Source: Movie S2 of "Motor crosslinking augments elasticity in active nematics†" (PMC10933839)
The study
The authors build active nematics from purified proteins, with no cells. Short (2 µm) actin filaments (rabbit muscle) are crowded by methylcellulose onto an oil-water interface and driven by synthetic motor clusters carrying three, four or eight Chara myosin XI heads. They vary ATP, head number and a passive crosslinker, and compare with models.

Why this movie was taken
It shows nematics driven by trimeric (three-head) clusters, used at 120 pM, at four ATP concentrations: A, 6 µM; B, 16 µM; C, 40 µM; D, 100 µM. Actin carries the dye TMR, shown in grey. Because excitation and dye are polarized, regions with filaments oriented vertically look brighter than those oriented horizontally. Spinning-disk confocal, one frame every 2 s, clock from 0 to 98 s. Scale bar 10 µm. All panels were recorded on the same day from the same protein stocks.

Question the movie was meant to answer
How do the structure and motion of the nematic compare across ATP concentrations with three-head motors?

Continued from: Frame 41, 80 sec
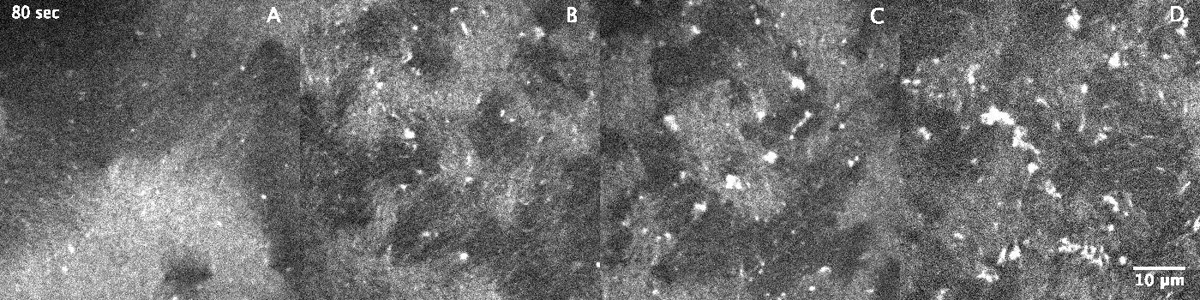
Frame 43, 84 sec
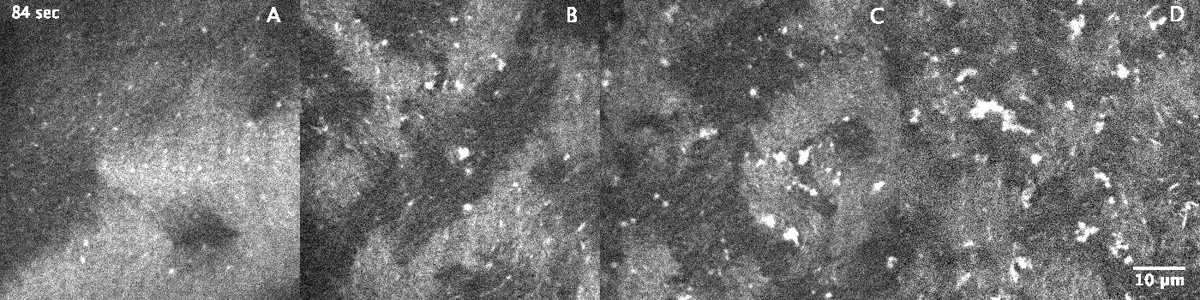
At 6 µM ATP, the upright dark lane is being erased faster than flow can carry it. Its lower end withdraws at about 7–8 µm/s while a speck inside climbs at only 4–5 µm/s, so the end nearly catches it and bright domains join across the gap. Filaments there are probably turning vertical, perhaps by unzipping as in the earlier wall. The opposite dark front has stalled, and the trapped dark island rises near 2 µm/s while widening from about 9 to 15 µm.

At 16 µM, two aggregates travel together at 2.6–3.4 µm/s as an oblique dark band tens of micrometres long assembles, another brief episode of broad alignment.

At 40 µM, shear becomes swirling: a rod-like aggregate turns about 75° as one neighbour approaches another from 15 to 5 µm, while a third, moving near 4 µm/s, pulls away. A bright domain gathers around them.

At 100 µM, the largest aggregate tilts only about 10°, and the looped one opens into two clumps, consistent with slow stretching or breakage.

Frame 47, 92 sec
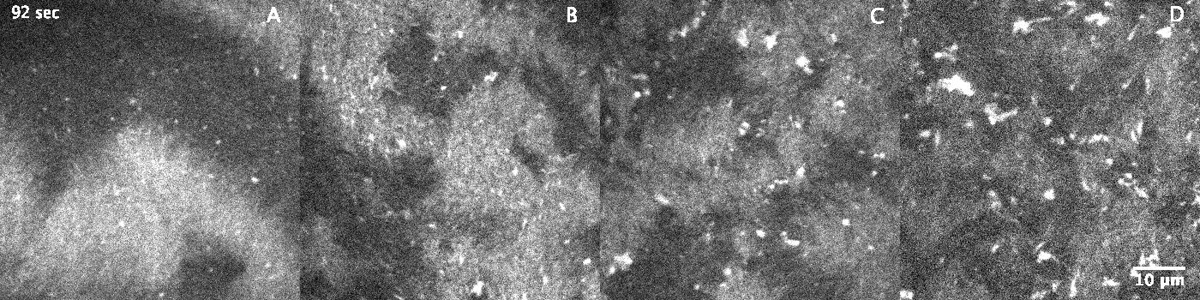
At 6 µM ATP, filaments turn to reshape a broad domain into an arch, while flow contributes little. The domain's outer side darkens as its border sweeps down in bursts of 4–5 µm/s, about 2 µm/s on average; one nearby speck slides sideways at 1.5 µm/s and another barely moves, so filaments there are probably rotating toward horizontal. The speck pair converges sideways from about 14 to 7 µm, so simple horizontal stretching does not explain this turn. The trapped dark island reverses, then sinks near 2 µm/s.

At 16 µM, paired aggregates travel down together at 3–4 µm/s, away from another probably rising by the end. A bright domain more than 30 µm across fills between them, supporting vertical stretching that turns filaments upright.

At 40 µM, swirling becomes vertical stretching: one aggregate leaves downward at 4–5 µm/s while others climb at 1–5 µm/s. The bright domain broadens, then breaks up.

At 100 µM, the largest aggregate climbs at about 1 µm/s and leaves its trailing piece nearly 10 µm behind, so even this slow flow probably pulls loosely joined aggregates apart.

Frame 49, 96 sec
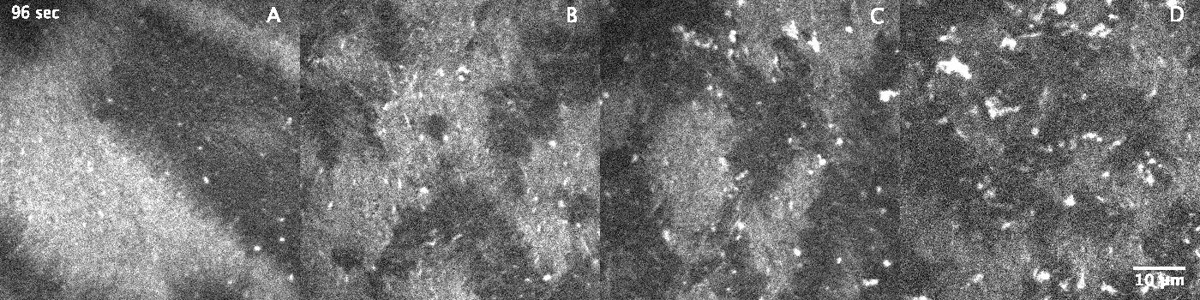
At 6 µM ATP, vertical stretching probably turns filaments upright and erases the arch. Outer specks converge sideways on its border at about 2–3.6 µm/s while the trapped dark island sinks near 2 µm/s. The dark notch fills and the bright front then climbs at about 7 µm/s, faster than trackable specks, so rotation adds to transport. Flow matters more here than in the last interval.

At 16 µM, two aggregates part vertically from about 13 to 23 µm but approach horizontally from 17 to 7 µm. The broad domain breaks up, yet filaments between them brighten: the same coupling in smaller domains.

At 40 µM, aggregates stream sideways at 3–5 µm/s away from a chain that swings nearly horizontal, and darkness opens between them, matching horizontal stretching.

At 100 µM, the largest aggregate and one below part from about 28 to 34 µm, each moving near 1 µm/s. Order and speed thus change differently with ATP: domains are broadest at 6 µM and finest and faintest at 100 µM, yet flow is clearly slow only at 100 µM. Ready detachment of three-head clusters is one possible cause, not visible here.

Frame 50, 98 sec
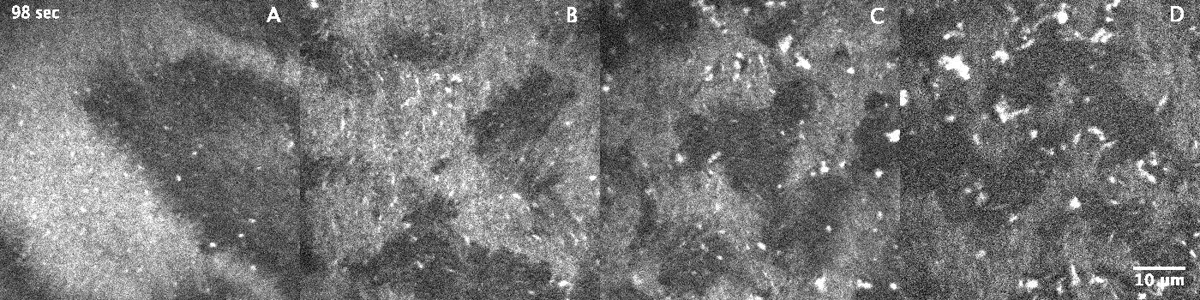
At 6 µM ATP, flow carries the vertically aligned domain's border sideways while filaments turn upright around the dark domain's ends. Specks in the dark domain move at about 2.5–4.5 µm/s, and the border beside one keeps pace at about 3 µm/s. Meanwhile, the bright domain joins the upper bright band within 2 s, capping the dark domain, and brightness appears below it. This capping is probably mostly rotation, because flow at these speeds would hardly span the gap.

At 16 µM, a bright domain replaces much of a dark one, again without reliable tracking. At 40 µM, the large bright domain is cut by darkness within 2 s.

At 100 µM, the largest aggregate hardly moves and others creep below 1 µm/s, among faint patches that are finer than at any lower ATP. Some local alignment therefore survives, but long-range order is lowest here. In the study's four-head movie, flow at 100 µM ATP is just as slow although the layer is smooth, broadly aligned and nearly free of aggregates, so aggregates are not needed for slow flow. Detachment at high ATP could explain the slowing in both, but neither movie shows attachment.

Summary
Three-head myosin XI clusters probably bridge antiparallel actin filaments and slide them apart. The resulting extensile stress bends and shears the aligned layer, while the flow reorients the filaments. At 6 µM ATP, filaments stayed aligned over tens of micrometres. Flow was uneven: many filaments moved near 1 µm/s around 44–48 and 84–92 s, while specks reached 4–6 µm/s at 50–60 s. A bent wall broke at 48–58 s, probably by unzipping into defects, and a broad domain re-formed from 66 s, carried mostly by flow. At 16 and 40 µM, ragged domains split and merged, often within 2 s, with aggregates moving at up to about 4–5 µm/s. Occasional wide domains, as at 76 s at 16 µM, did not last. At 100 µM, aggregates present from the start moved at about 1 µm/s or less, yet nearby ones rotated or separated together, showing organized flow among fine, faint patches. At the lower three concentrations, aggregates separating along one axis often preceded or accompanied matching filament reorientation.

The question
The movie answers this partly. Structure differs clearly: the distance over which the shading stays correlated is about 11.5 µm at 6 µM, 7 µm at 16 and 40 µM, and 5 µm at 100 µM, where contrast is also about half. Motion does not rise with ATP: typical trackable speeds are about 2.1, 2.5, 2.1 and 0.75 µm/s, so the lower three overlap and 100 µM is slowest. Patterns turn over faster at 16 and 40 µM, so fast motion there is probably missed. The four-head movie, with the same ATP series, also slows at 100 µM (about 0.5, 1.6, 2.5 and 0.4 µm/s) but keeps broad domains, and at 6 µM it is much slower than with three heads. Crosslinking by long-held heads at scarce ATP and detachment at high ATP fit this; in single myosin V motors, runs shorten as ATP rises (PMC7211485). Attachment is not visible here. One field per condition, few tracers and 2 s sampling prevent reliable averages or defect counts. The file order and the broader, steadier domains of the other four-panel movie support this one being the three-head series, without proving it.

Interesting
First, bright aggregates cover about 0.1% of the field at 6 µM, 0.8% at 16 µM, 1.4% at 40 µM and 3.2% at 100 µM, already at 0 s and with little growth at 100 µM. They might thin the layer and weaken its order. However, in the four-head movie aggregates are rare at every ATP level and do not increase with it, so ATP alone does not make them, and slow flow at 100 µM does not need them. The trend is clear; the cause is uncertain. Motor-free controls, two-colour motor imaging and replicates with randomized preparation order would test it.

Second, domain edges at 6 µM repeatedly outran nearby specks (10, 32 and 84 s), though at 66–70 s most of the front kept pace with them. Orientation probably spreads by rotation or defect motion as well as transport. I am moderately confident, as specks may not follow the filaments. Sparse labelled filaments, faster imaging and two polarizations would separate the two.

Third, flow at 6 µM reached about 6 µm/s despite scarce ATP, while four-head clusters at the same ATP moved the layer at about 0.5 µm/s. Extra heads may hold filaments together and resist flow, and sliding may add up over broad domains. The speeds are reasonably sure; the mechanism is a guess. Filament gliding at matched ATP and cluster number, compared with flow and domain size, would test it.

